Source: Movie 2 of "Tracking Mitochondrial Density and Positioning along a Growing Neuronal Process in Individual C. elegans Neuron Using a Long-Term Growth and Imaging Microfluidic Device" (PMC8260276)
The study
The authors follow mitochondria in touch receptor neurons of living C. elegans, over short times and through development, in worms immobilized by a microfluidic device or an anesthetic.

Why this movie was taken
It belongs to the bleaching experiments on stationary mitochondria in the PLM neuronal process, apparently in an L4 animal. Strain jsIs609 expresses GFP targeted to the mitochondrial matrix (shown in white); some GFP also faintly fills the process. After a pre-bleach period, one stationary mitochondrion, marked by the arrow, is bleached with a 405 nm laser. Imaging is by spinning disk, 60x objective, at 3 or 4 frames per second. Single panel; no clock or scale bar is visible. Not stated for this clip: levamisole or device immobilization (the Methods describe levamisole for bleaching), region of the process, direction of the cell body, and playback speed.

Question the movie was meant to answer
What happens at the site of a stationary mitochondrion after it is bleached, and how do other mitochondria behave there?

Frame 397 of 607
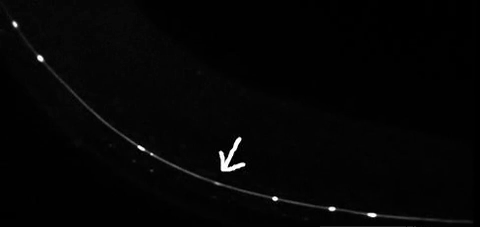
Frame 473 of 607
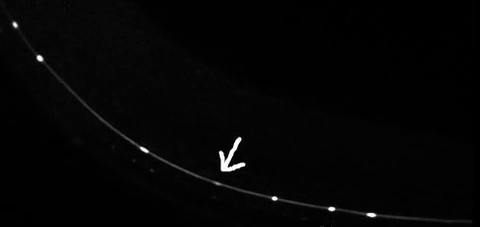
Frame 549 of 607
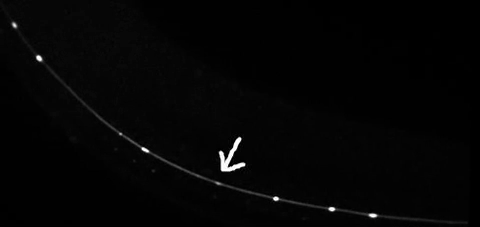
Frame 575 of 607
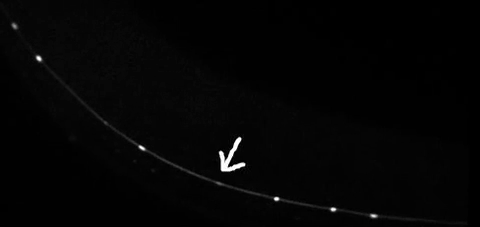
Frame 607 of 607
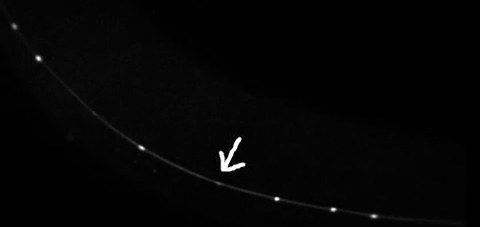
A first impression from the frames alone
Two oppositely moving mitochondria stay coupled, shuttle back and forth as one body, then part with a rebound. Seen: the two points merge by about frame 416. The joint body slides back, forward and back again (about 433-451, 468-473, 485-503). It becomes long and tapered at 485-503 and splits by 520. The larger organelle then regains ground toward the arrow while the small one continues the other way. Parked neighbours shift far less. The small organelle did not visibly displace the docked mitochondria it overlapped earlier, but this undocked one moved with it. Inference: a temporary mechanical link (tether, transient fusion or steric jam) pits opposing motors against each other, and the rebound looks like release of a stretched link. Caution: the larger one also reverses alone later, so its own motors could explain part of the motion.

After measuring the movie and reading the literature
Two mitochondria meet, move together, then part
In one worm nerve fibre, two mitochondria travelling in opposite directions met, stayed together for about 105 movie frames, during which the small one was once clearly carried backwards by the large one, and then parted; what held them together was not tested.

This is one meeting in one movie, and a physical link was not tested: there is no membrane marker, second colour, mutant or second meeting.

A small mitochondrion moving anterogradely (leftward by the arrow on the paper's kymograph) and a larger retrograde one met where no mitochondrion was parked. They touch at frames 415-417 and the large one turns back at 419. Over about 105 frames the pair goes left 8.3 px, right 7.7, left 11.2, right 3.3 and left 3.3, and the small one separates at 519-521. The observation is confirmed. One refinement: a dim shoulder, probably the small organelle, is already on the far side at 455-461.

Is this coupling? At 489-519 both can be resolved. Their steps correlate at 0.92, which none of 14 circular shifts reaches. At 503-507 both jump about 3 px right, the small one against its own direction, while on the side from which the large one cannot push it. Simulated profiles with an independent small organelle give no such jump; a tethered one does. Parked mitochondria and tissue spots moved at most about 0.4 px. Far from the large one, the small one never went right by more than 0.74 px in 112 samples.

Other measurements go against a simple tether. One excursion carries much of the correlation: without 503-511 it falls to 0.47, and at 511-519 it is -0.46, so the pair was loosening before it visibly split. The two already move right together at 10-14 px spacing before touching, so a local shift of a shared track remains possible. The large one also reverses alone, by 6.2 px at 549-563, near the same place. The 'rebound' begins on time, yet 24 of 104 solo windows show an equal or larger advance, so recoil is not supported.

Lasting net matrix mixing is unlikely: the small organelle's signal is 1139 before and 1099 just after. Saturation limits this for the large one, and brief or equal exchange is not excluded.

The source plots this event as Extended Data Fig. 3-2D, labelled an anterograde cross, without comment on the shuttle; the file is thus the cross example, not the captioned pause. Two other movies contain no such meeting, and one pair in Fig. 3C crosses smoothly. Transient union of moving axonal mitochondria is known in Drosophila; what may be new is one carry against travel direction. Interest is modest.

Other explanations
1) A shared local track or cytoplasm shift moves both (22%). For: correlated steps (0.73) before contact at 10-14 px, rightward 2.05 px in S. Against: parked mitochondria and tissue spots do not follow; after the split S goes steadily left while L goes right. A shift confined to the few microns around the pair is not excluded.
2) L shuttles by its own motors and S only queues or coincides (18%). For: L reverses alone by 3.3 px at 333-339 and 6.2 px at 549-563; three right-hand turns (2 joint, 1 solo) all at 205-207 px; reversals >= 3 px are 3 in 105 joint frames and 2 in ~150 solo frames, too few to separate. Against: does not explain S going right on L's left. Probably explains part of L's motion.
3) Full fusion with lasting net matrix change, then fission (5%). Against: S integrated signal 1139 before, 1099 just after; L -7%, parked ones 0 to -9%; joint signal 6180 at 485-517, near the sum ~6110. L is saturated, so weak for L. Equal exchange or outer-membrane fusion not excluded.
4) Image artefact: not the cause. Simulation excludes blur. Black padding grows at the right border and the parked set moves opposite to L with slope ~ -0.15, perhaps because alignment followed the bright mover (inference); small, and of the wrong sign.

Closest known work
Nearest: PMC4705540 (opened): Drosophila larval axons; 35 fusion/fission events, 8 between moving mitochondria, with combined fusion and fission likened to kiss-and-run. Same: transient union of two moving axonal mitochondria, then parting. Left as new: the joint back-and-forth and one carry against the small one's travel direction, not found in the passages read. Liu et al. 2009 kiss-and-run (PMC2771091): tried, not open. PMC13131547 (passages): model of head-on collisions and steric jams; repulsion alone gives no towing. PMC10369933 (passages): kinesin-1 and RIC-7 at the leading end of anterograde mitochondria in C. elegans; no encounters found. PMC8260276, the source (opened): plots the event without comment.

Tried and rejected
Elastic rebound: right frame, but ordinary in size and speed. Contact as sole cause of L's reversals: L also reverses alone. Two-blob fit through the whole overlap: side of S flips at 421-485 because L is clipped at 255, so only 489-519 used. Blur or fit artefact: rejected by simulation. Steady coupling right up to the split: rejected, steps decouple at 511-519. Recoil of parked mitochondria as biology: padding and slope near 1/7 suggest alignment; tissue spots mixed. Content exchange: no net change. Displacement of parked mitochondria in s01: centroids contaminated by the passing organelle.

